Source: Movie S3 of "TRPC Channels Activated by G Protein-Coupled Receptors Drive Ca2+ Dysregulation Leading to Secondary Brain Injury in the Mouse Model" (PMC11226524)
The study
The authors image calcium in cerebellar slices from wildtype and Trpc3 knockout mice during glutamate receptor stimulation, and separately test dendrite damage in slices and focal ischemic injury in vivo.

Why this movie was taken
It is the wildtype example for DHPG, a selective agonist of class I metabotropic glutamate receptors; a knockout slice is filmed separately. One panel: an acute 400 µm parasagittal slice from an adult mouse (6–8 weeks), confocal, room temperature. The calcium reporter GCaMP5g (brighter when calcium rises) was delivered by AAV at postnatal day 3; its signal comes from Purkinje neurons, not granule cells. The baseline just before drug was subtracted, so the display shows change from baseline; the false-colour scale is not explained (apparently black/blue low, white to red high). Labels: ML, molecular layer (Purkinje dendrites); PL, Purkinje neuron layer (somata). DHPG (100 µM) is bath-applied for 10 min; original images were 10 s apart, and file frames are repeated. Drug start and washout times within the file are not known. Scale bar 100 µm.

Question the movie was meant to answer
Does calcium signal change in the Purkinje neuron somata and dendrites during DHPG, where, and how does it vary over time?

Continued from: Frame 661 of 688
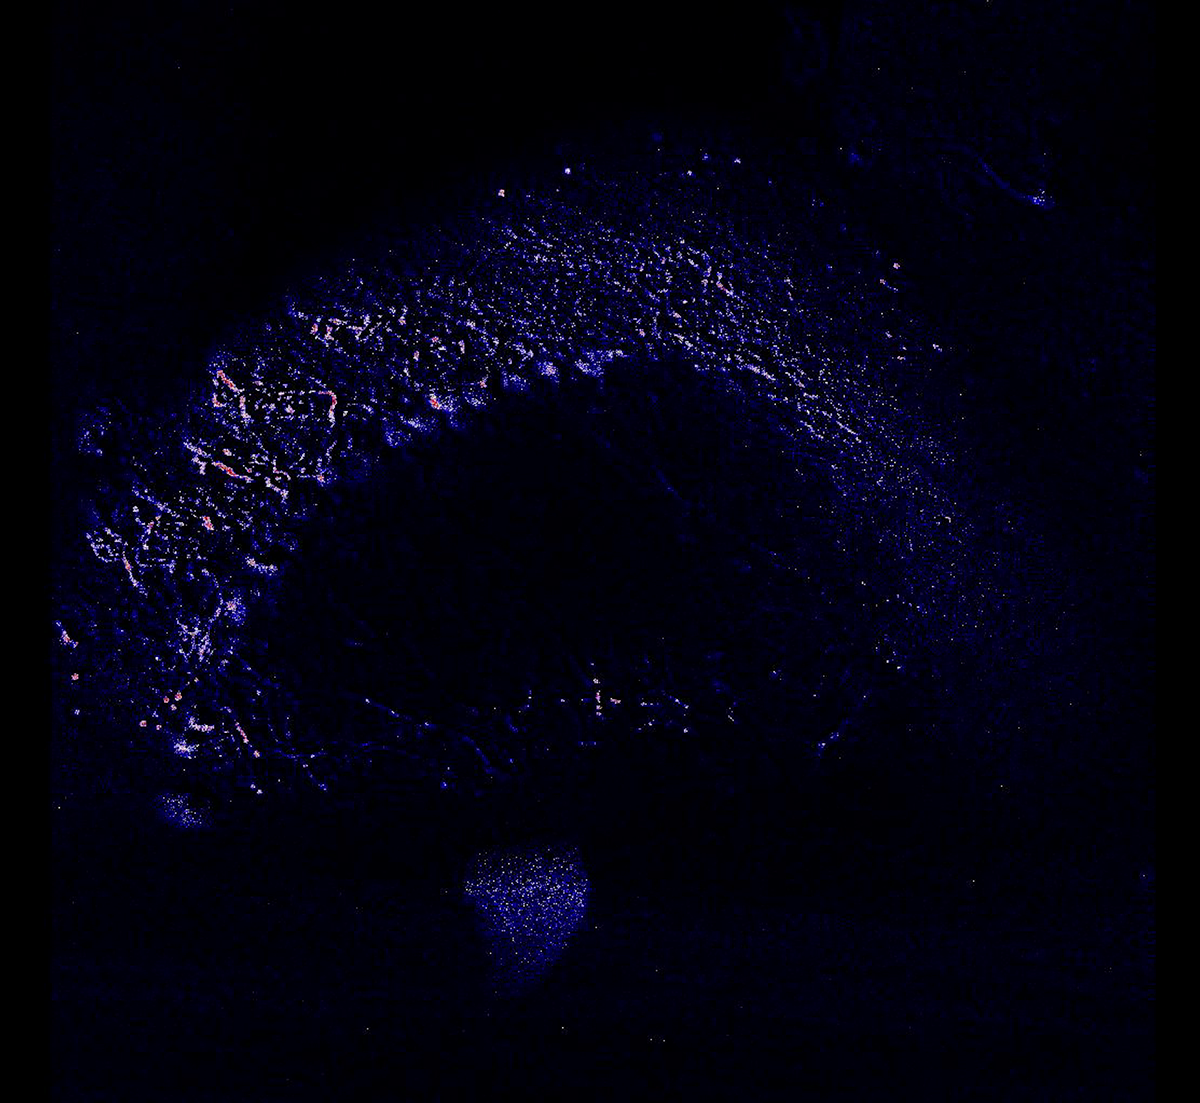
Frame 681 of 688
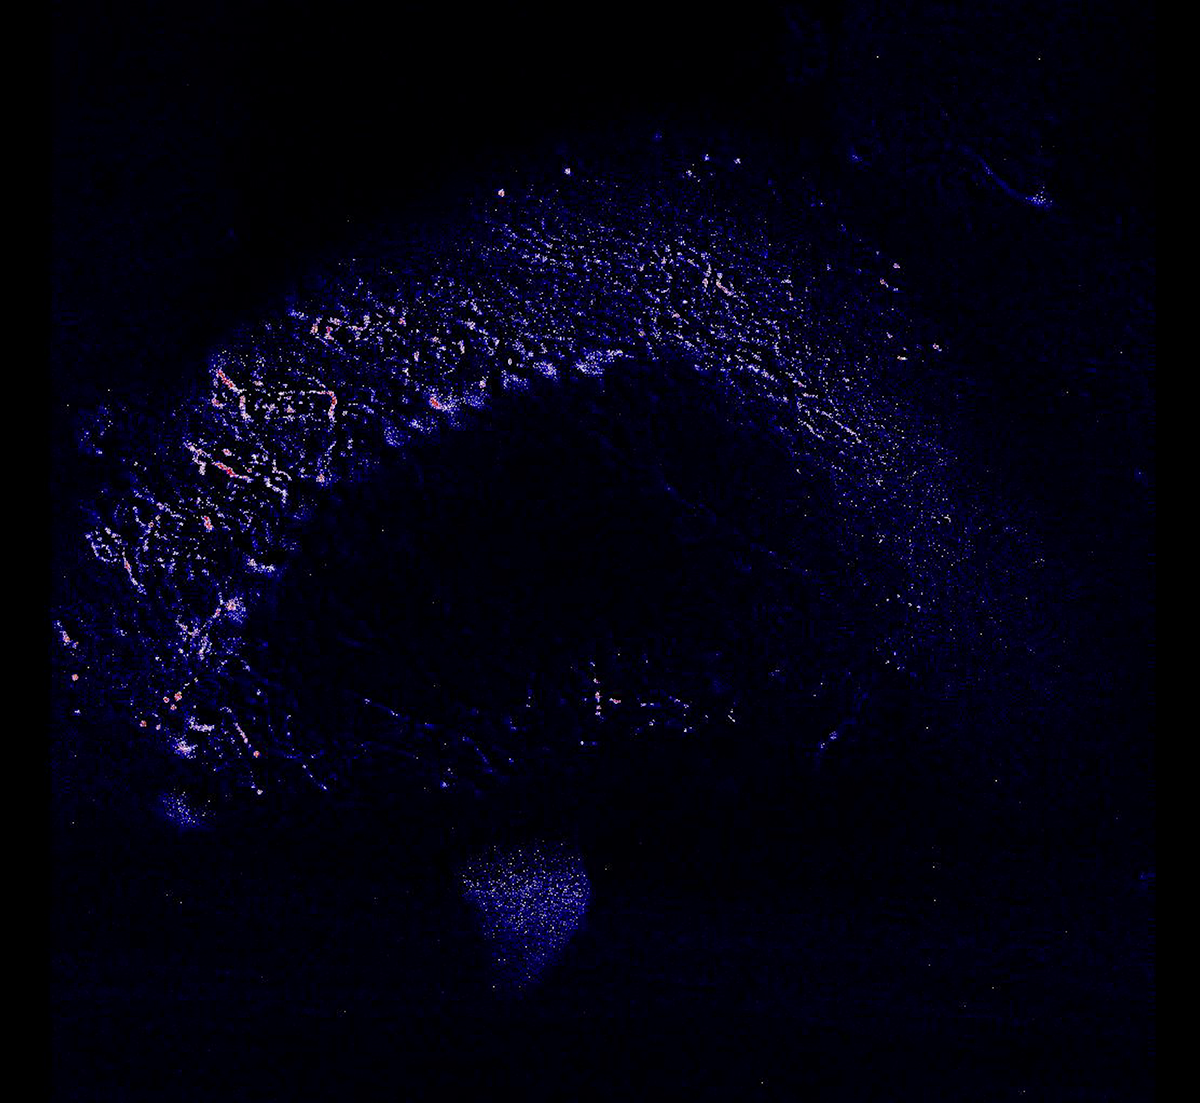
The Purkinje neurons stay in their weak late phase across two new images (20 s), with no new somatic transient and no rise spreading through the arbor. The active proximal dendrite stays above its resting level without recovering its earlier strength, and its soma flickers within the range seen between neighbouring images. The fixed dendritic outlines persist, still fitting tissue shift better than calcium.

Near the end of the movie, the calcium response reads as staggered somatic transients in some cells, a few of them rising twice and most over within about four minutes of the first rises. One soma held a lower plateau for about a minute longer, and one proximal dendrite stayed active for about four minutes. Since the recording probably ends with the DHPG application, this waning is more likely the cells' own limit on entry or release than washout; desensitization, feedback on TRPC3, store depletion and altered firing remain unresolved. TRPC3's share cannot be judged from this wildtype slice alone; that needs the knockout comparison.

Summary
DHPG activates mGluR1 on Purkinje neurons. From other work, Gq signalling then releases ER calcium through IP3 and opens TRPC3, which depolarizes the cell and can recruit voltage-gated calcium entry. GCaMP5g reports the summed calcium. After the opening card, the file holds 60 images at 10 s, matching the 10 min application, so washout is probably not shown. Somata stay near baseline for about a minute; one rises at frame 151 and a cluster in the same limb by frame 161. I count times from frame 151, at 1 s per file frame. By 20 s (frame 171) more somata join, and a patch of outer dendrite brightens, then ends by the next image. Over about 1–2 min (frames 211–261) somata fall out of step, and at least two rise a second time. Most decline by 2.5 min (frame 301), and the last strong soma, a late joiner beside the original far-end cell, fades by about 4 min (frame 391). One soma keeps a lower plateau until about 5 min (frames 441–481). A proximal dendrite becomes active at about 5 min (frame 441) and waxes and wanes to the end. Calcium supply probably wanes while pumps clear it; desensitization, calcium feedback on TRPC3 (PMC6116156), store depletion and altered firing remain possible causes.

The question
The movie answers this largely. Somatic calcium clearly changes: a subset of somata in one limb rises (frames 151–191), follows staggered and sometimes repeated transients (211–261) and falls to a weak level (301–391). The opposite limb adds only faint somatic signals, the clearest from about frame 441. Dendritic change is local: an outer patch (171) and one proximal branch that stays active for about four minutes (441–681). No rise sweeps the arbor, although brief or spine-confined signals could be missed at 10 s sampling. In the paper's glutamate movie, apparently of the same slice, the arbor does fill, so the sensor can report it. The sharpening dendritic outlines late on (481–681) look more like tissue shift than calcium: bright edges and dark gaps grow together, and axons and the knockout slice show similar sharpening. The authors describe sustained dendritic loading; here only the one branch supports that clearly. In the knockout DHPG movie, fewer and weaker soma-sized signals appear, reaching half their height about 2.5–6.5 min after the recording starts, against 1–2 min for the main wildtype somata. This is the direction expected if TRPC3 supports the response, but it is one slice each, with unknown sensor levels. This slice alone cannot separate entry from release.

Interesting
1. Neighbouring somata respond asynchronously under a shared bath drug (frames 151–261), and at least two fall and rise again. A second rise argues against a one-way loss of mGluR1 signalling or stores in those cells; each may cycle between entry or release and clearance. I am confident of the staggering and the repeats, not their cause. Faster imaging with tetrodotoxin, calcium-channel blockers or store depletion, plus a dye tracking drug arrival, would test it.

2. A proximal dendrite is active late, for about four minutes, while its soma stays modest (frames 441–681). This could mean local mGluR1 signalling outlasts the somatic response. I am fairly sure the signal is calcium, since nearby outlines stay fixed while it rises and falls, but it occurs in one cell and may be spontaneous. Fast imaging with a calcium-insensitive marker, an mGluR1 antagonist and store depletion would help.

3. The opposite limb responds only faintly, and its clearest soma is late (about frames 441–501). In the glutamate movie of what appears to be the same slice, several somata there respond, some strongly, so absent sensor cannot be the whole reason. Glutamate also opens ionotropic receptors, so a weaker mGluR1–TRPC3 pathway, poor drug access or depth are possible. TRPC3 is present in all Purkinje cells but higher in zebrin-negative ones (PMC6733575); zebrin bands run parasagittally, so both limbs in this plane may well share a band, which weakens that explanation. Confidence is low. Repeating DHPG with a depolarizing control, and staining for zebrin, mGluR1b and TRPC3, would distinguish them.

